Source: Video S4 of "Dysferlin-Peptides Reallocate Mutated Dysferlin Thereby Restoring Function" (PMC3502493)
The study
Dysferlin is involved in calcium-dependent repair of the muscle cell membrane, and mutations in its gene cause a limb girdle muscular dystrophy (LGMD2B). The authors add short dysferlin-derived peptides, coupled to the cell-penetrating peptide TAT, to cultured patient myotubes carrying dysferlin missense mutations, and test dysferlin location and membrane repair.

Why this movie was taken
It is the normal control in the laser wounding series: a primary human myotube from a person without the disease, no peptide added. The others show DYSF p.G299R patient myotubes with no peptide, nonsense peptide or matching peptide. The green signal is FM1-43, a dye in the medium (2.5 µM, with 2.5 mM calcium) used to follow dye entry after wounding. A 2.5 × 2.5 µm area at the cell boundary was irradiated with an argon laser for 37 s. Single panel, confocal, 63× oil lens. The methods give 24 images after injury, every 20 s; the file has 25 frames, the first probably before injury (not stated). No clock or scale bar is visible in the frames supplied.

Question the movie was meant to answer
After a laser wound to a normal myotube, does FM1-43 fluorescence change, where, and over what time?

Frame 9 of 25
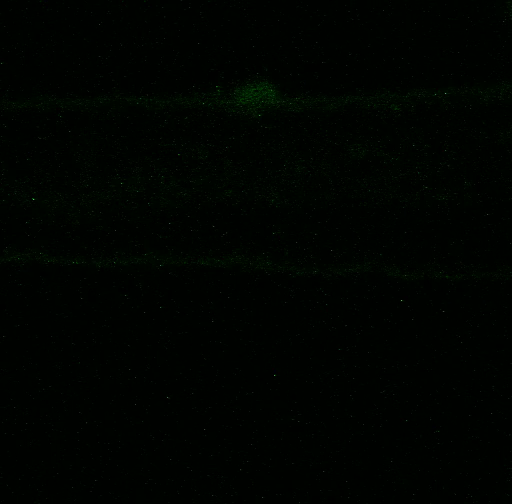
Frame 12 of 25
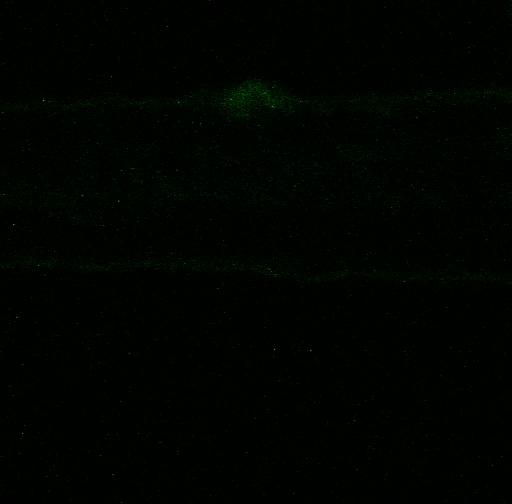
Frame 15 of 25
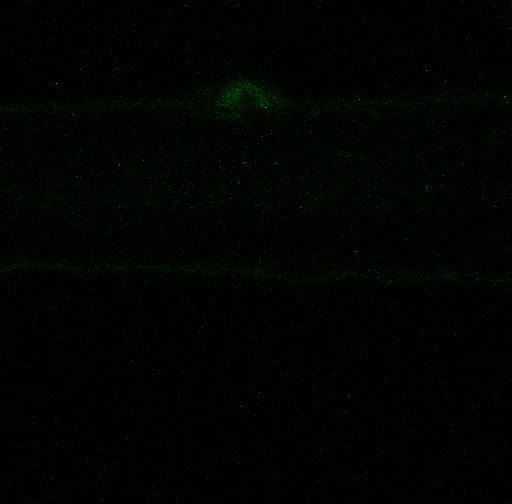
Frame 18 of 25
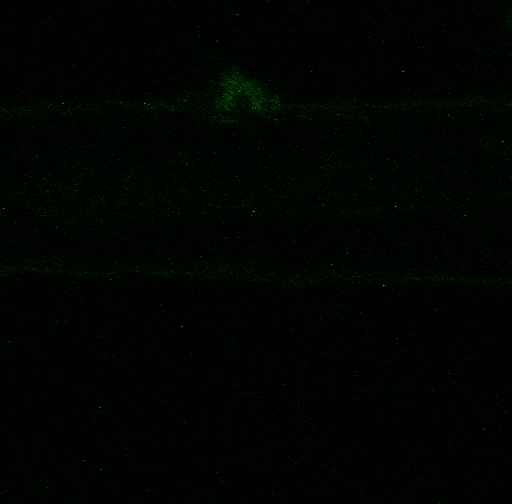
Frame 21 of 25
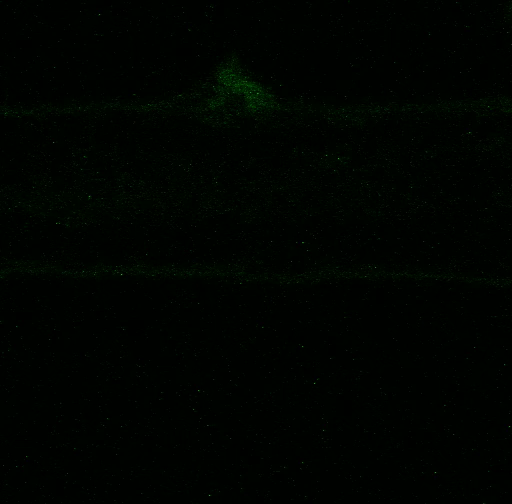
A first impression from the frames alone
The wound's stained membrane moves from the cytoplasmic side to an external, non-plateauing protrusion. Seen: the compact cap of frame 9 becomes an arch over a dark core (12 to 18), a peak (18 to 21), then a blunt crown beside a cleft (24 to 25). The foot beneath the edge stops growing early and fades, and the deep cytoplasm gains no dye front. The notes put total local FM1-43 at about seven times the frame 3 level, mostly outside the edge. Known: FM1-43 reports any exposed lipid, not only entry through a hole. Inference: the normal cell blocks inward dye early but keeps exporting or unfolding membrane for minutes. A fluorescence measure that includes this external material would score a repairing cell as still leaking, so separate inside and outside measurements matter for the comparison with patient cells.

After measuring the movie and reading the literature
Wounded muscle cell keeps building an outside cap
In one filmed healthy human muscle cell, a laser wound let in little dye but stained material kept piling up on the outer surface to the end of the roughly eight-minute film, and all three filmed patient cells piled up outside material too.

What cannot be tested comes first: there is one normal cell, one focal plane and one dye. Whether the hole is closed, and whether the outside material is exported, unfolded or burnt membrane, stays open.

A torn muscle cell must plug its surface and then deal with the plug. This film, the healthy reference for dye entry, shows little entry and a good deal of outward growth. I tracked the cell edge on unwounded flanks. Outside signal climbs from about 1,350 at frame 3 to 55,200 at frame 25, with a steady late slope at three edge margins and almost none on the flank. The whole cell drifts down while the tip rises, so drift is not the cause. Signal at and just beneath the edge peaks near frame 12 and falls. The arch is real: limbs of 37 and 33 around a core of 15. The first reading is wrong on two points: the rise is four- to six-fold, not seven, and nothing shows material crossing from the cytoplasmic side. The deep cytoplasm has no front but is not perfectly flat.

The sister films narrow the meaning. External material appears in 4 of 4 laser-wounded cells, and is still growing at the end in 3 of 4: the normal cell, the untreated patient cell with its ring-like blebs, and the peptide-treated cell with its threads. Outward growth therefore does not mark normal repair. Absolute rates cannot be compared safely, because background noise differs between films. What differs within each film is how much of the gain is outside: 0.64 in the normal cell, 0.17 in the untreated patient cell.

The first reader feared that such material makes a repairing cell look leaky. A box scan speaks mostly against that. At frames 8 and 15 the normal cell is lowest wherever the box sits. An edge-centred box still ranks nonsense peptide above matching peptide near 300 s, and swaps them only slightly at the very end. The paper plots to 300 s and does not say on which side its 'adjacent' box lay. Placement shrinks the peptide difference; within that window it does not reverse it unless the box is centred outside the cell.

The structure itself is known. Electron microscopy of laser-wounded human myotubes found disorganised membrane and filaments outside the wound, lasting tens of minutes; annexin-marked protrusions and blebs are published too. The paper's figure shows the early cap uncommented. What remains is modest: minutes of external FM1-43 growth measured apart from entry, in one normal and three patient cells, of which one patient cell stops.

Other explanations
1. Blebs or outward-herniated cell body rather than compacted membrane: about 35% as a contributor (overlaps the best explanation). For: rings in S1, dark core in S4. Against: S4 is irregular and multi-limbed, with no closed thin ring.
2. Laser-damaged residue that keeps binding dye: about 20%. For: 37 s exposure and outside material in 4 of 4 laser cells whatever the genotype. Against: shape reorganises from arch to peak to crown. Not tested: no unwounded or fixed-cell irradiation control.
3. Hole still open with local entry: about 10%. Against: near-inside strip falls after f12, deep signal near pre-injury. Not excluded without a late dye.
4. Tilted piece of cell or focus change: about 7%. Drift is real but opposite; flank edge band falls only modestly (7,097 to 5,705). No z-stack.
5. Scaling, bleaching, repeats within the movie: under 3%.

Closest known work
Nearest, PMC7409186 (opened): laser-wounded human myotubes; TEM shows disorganised membrane and filaments outside the cell at the wound (cap subdomain); FM1-43-stained filaments were seen randomly in their assays; cap lasts tens of minutes. Differs: immortalised line, two-photon 1.3 s wound, cap followed as AnxA6-GFP for about 2 min, whole-cell FM1-43 plateaus at about 80 s.
PMC8877144 (opened): annexins A4/A6 on a structure protruding outside human myotubes.
PMC9431694 (opened): mouse fibre repair cap with annexin A6 blebs; FM 4-64 measured.
PMC5031802 (opened): patch exposes phosphatidylserine outside; macrophages remove it.
PMC3274833 (opened in passages): similar FM1-43 assay in immortalised myotubes; wild type reseals with no influx to 280 s; external material not mentioned in passages read.
Lead from memory, not opened or found: Marg et al. 2012, Traffic, slow repair and a 'repair dome' in human myotubes.
Left as new: minutes-long external FM1-43 growth measured apart from entry, 1 normal and 3 patient cells.

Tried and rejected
- Whole-cell drift as the cause: rejected.
- Fixed wound box y 85-150 gave a false plateau because the cap leaves it; replaced by edge tracking.
- 'Seven-fold': not reproduced.
- External growth as a mark of normal repair: rejected, 4 of 4 cells have it.
- Normal cell mis-scored as leaking through external material: not supported by the box scan.
- My own first conclusion, that an edge-centred box reverses nonsense versus A2: narrowed. It was true only at the last frames and by a small margin.
- S2 single-frame jumps (f7 in a check, f9) were edge-tracking failures; they vanish with smoothed edges.
- AFM movie S5: no dye, not informative.
- Searches for FM1-43 external-membrane confounds and shed blebs at muscle wounds found no direct match.

